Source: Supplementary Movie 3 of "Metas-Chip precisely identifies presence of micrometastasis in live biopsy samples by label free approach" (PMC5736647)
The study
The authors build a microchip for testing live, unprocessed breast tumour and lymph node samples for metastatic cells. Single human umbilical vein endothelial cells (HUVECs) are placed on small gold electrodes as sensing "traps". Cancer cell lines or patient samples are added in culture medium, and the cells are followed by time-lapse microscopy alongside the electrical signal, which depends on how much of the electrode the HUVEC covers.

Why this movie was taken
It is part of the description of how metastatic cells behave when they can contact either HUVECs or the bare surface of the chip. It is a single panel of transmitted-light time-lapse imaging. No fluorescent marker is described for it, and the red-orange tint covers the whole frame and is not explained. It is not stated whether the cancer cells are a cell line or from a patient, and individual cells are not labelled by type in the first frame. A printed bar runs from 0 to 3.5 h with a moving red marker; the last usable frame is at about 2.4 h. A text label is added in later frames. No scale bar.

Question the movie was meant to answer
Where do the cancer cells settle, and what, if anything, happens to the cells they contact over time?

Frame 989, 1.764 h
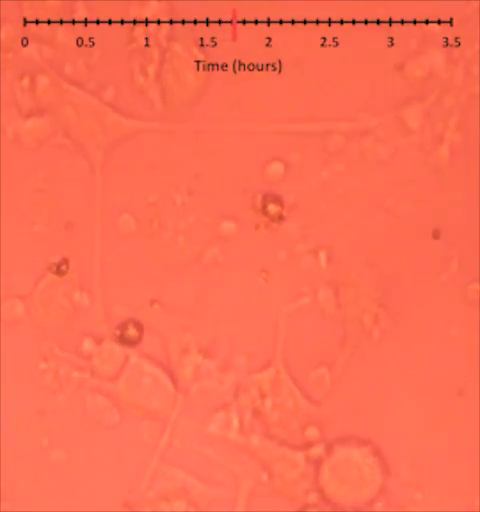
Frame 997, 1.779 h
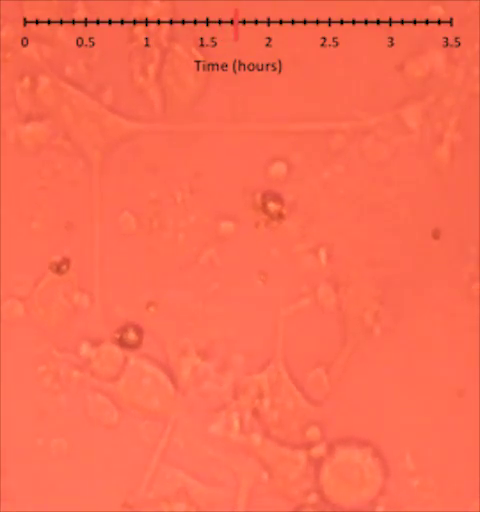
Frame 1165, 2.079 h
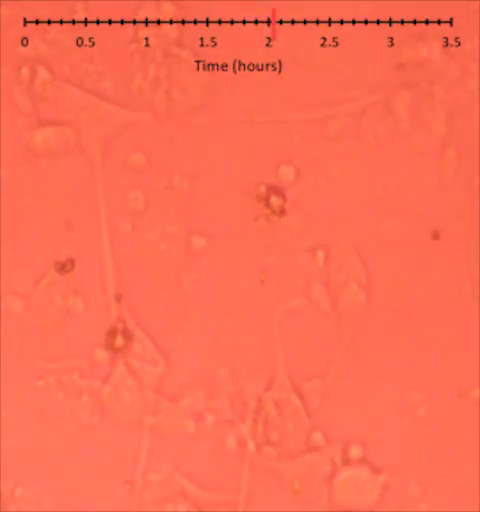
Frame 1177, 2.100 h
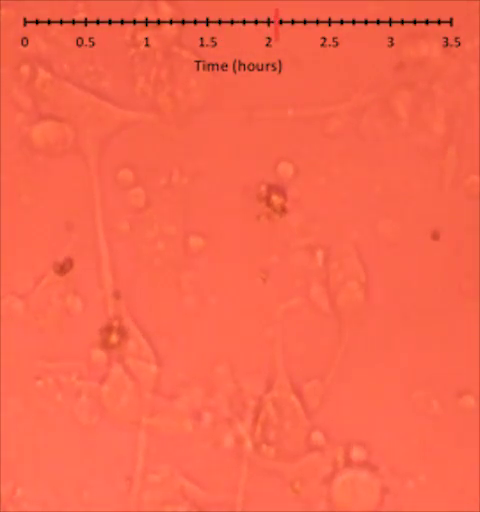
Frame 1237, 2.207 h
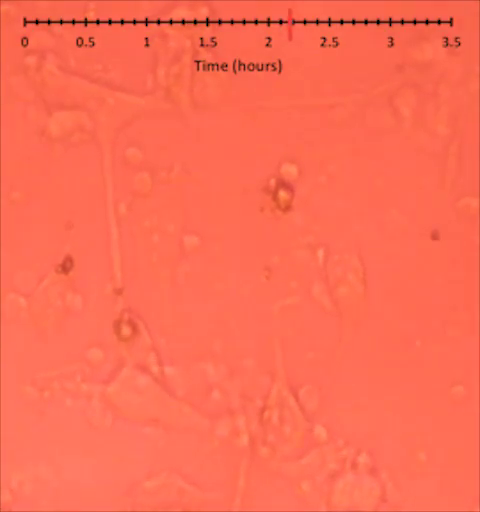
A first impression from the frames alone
Two HUVEC edges reconnect at the metastatic cell just before its rim turns spiky. Frames: at 1.850-1.920 h a thin concave margin extends toward the free lower part of the branched cell's process, which had drifted away for about half an hour. By 1.987 h the process has swung back by about one cell diameter and meets the margin at or beside the metastatic cell. The spiky rim and unresolved HUVEC border are clear at 2.057 h. Inference: endothelial search, capture and re-tensioning may have deformed the attached cell, so the event that looks most like invasion could be HUVEC self-reconnection across it.

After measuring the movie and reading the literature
Vessel cells' own strand tugs the "invading" cell
In one movie, a round cell labelled metastatic is shifted when a vessel cell's strand straightens beside it, and later springs off still round, so part of what is labelled invasion may be vessel cells pulling on a passive passenger.

The tests that would settle this, an inert bead, membrane labels and a force measurement, cannot be run here. Everything below concerns one cell in one movie; 0 of 5 other movies, sparsely sampled, had comparable geometry.

The first reader saw two HUVEC edges meet at the metastatic cell just before its rim became spiky. The meeting is real. A thin margin appears above the cell from about frames 1005-1025. Between 1089 and 1101 the branched cell's process moves right by roughly 0.75 cell diameter, read by eye. The cell moves 11.2 px in 1089-1097 while debris moves 0.27 px; this is the second largest of 196 such steps. Process, particle and margin then converge at its upper edge.

Two parts need correcting. The process was probably not free: averaged frames show a faint sheet joining it to the cell's notch. And the rim was not smooth: a bright-tipped satellite is there by 981-1005 and moves from 180 to 270 degrees round the rim. Roughness was 0.35 px before HUVEC contact, about 1.0 after it, 1.4-1.5 after the meeting and 0.95 later. The second rise is real but modest, reversible and partly overlapping HUVEC edges. This partly meets the reader's refutation criterion, although a discrete moving tip looks more like a bead or bleb than new invadopodia.

The file runs to 3.5 h. At 1397-1437 the labelled HUVEC is drawn to a peak with a bright neck to the cell. By 1441 the cell has jumped 53.5 px with debris still. It stays round and apart until about 1605-1641, and the peak rounds off.

Evidence against my reading: the largest step, at 1289-1297, is a different event. The release jump is 21 degrees off the strand line, with a 13 px fall-back, so local flow remains possible. Tension and passivity are inferred.

I put passive carriage by HUVEC structures at about 60%, with cancer-cell protrusion at 20%.

The paper uses this movie for direct homing by invadopodia. Figures 1, 2, 3, 5 and 6 do not show this sequence, and keyword searches of both supplements found no account of it. HUVEC protrusions around inert microspheres are published, as are cancer-cell projections onto endothelium. What remains new is this single shift and release.

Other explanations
1. First reader's version: a free process searched, met the margin, and deformed a smooth cell. About 15%. For: timing of convergence and of the second roughness rise. Against: the satellite was present by 981-1005, and the process seemed already joined by a faint sheet.
2. Cancer-cell protrusion or pulling (the paper's reading). About 20%. For: a contact feature precedes the meeting, unlabelled protrusions cannot be excluded, and PMC4697439 reports cancer-cell projections on endothelium within 1.5 h. Against: a discrete bright tip moving round the rim; the cell never spreads and comes off round.
3. Focus or compression artefact for the whole event. About 5%. For: fine rim serration coincides with low contrast and block artefacts. Against: cell steps of 11.2 and 53.5 px with debris moving <=0.3 px.
4. For the 1441 jump only: stage drift is excluded. Local flow is not; the 21-degree offset and fall-back leave it open.

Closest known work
PMC7671188 (opened by keyword), nearest: HUVECs put actin-rich protrusions around inert 15 um microspheres and fibrin clots without flow. Same: endothelial structures act on an attached body. Differs: engulfment and retention, not carriage and release.
PMC4697439 (opened by keyword): projections develop from the cancer cell towards endothelium within 1.5 h. Same: strands linking tumour and endothelial cells. Differs: direction of origin; here the visible strand belongs to the branched cell, taken to be a HUVEC.
PMC8222393 (search result only) and PMC6689027 (search result only): flow-dependent endothelial remodelling, and filopodia under pulling forces through beads.
Left as new: one round cell shifted as an endothelial strand straightens, then released, in a movie presented as invasion.

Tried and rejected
Threshold segmentation merged with HUVEC edges; not used. The ring tracker of a check lost the cell after 1437; later roughness values discarded and the track redone. The automatic process-line fit locked onto a neighbouring streak before 1093, so that displacement is by eye. Margin detection by column was too noisy for a distance curve. Template tracking of the far-right dot failed. Claim that the release jump ran along the process: narrowed after a check measured 21 degrees off. The 1289-1297 step was viewed: there the upper particle and a thin line separate from the strand and the cell moves right; cause not determined. Post-release steps at 1477 and 1585-1609 were not interpreted.

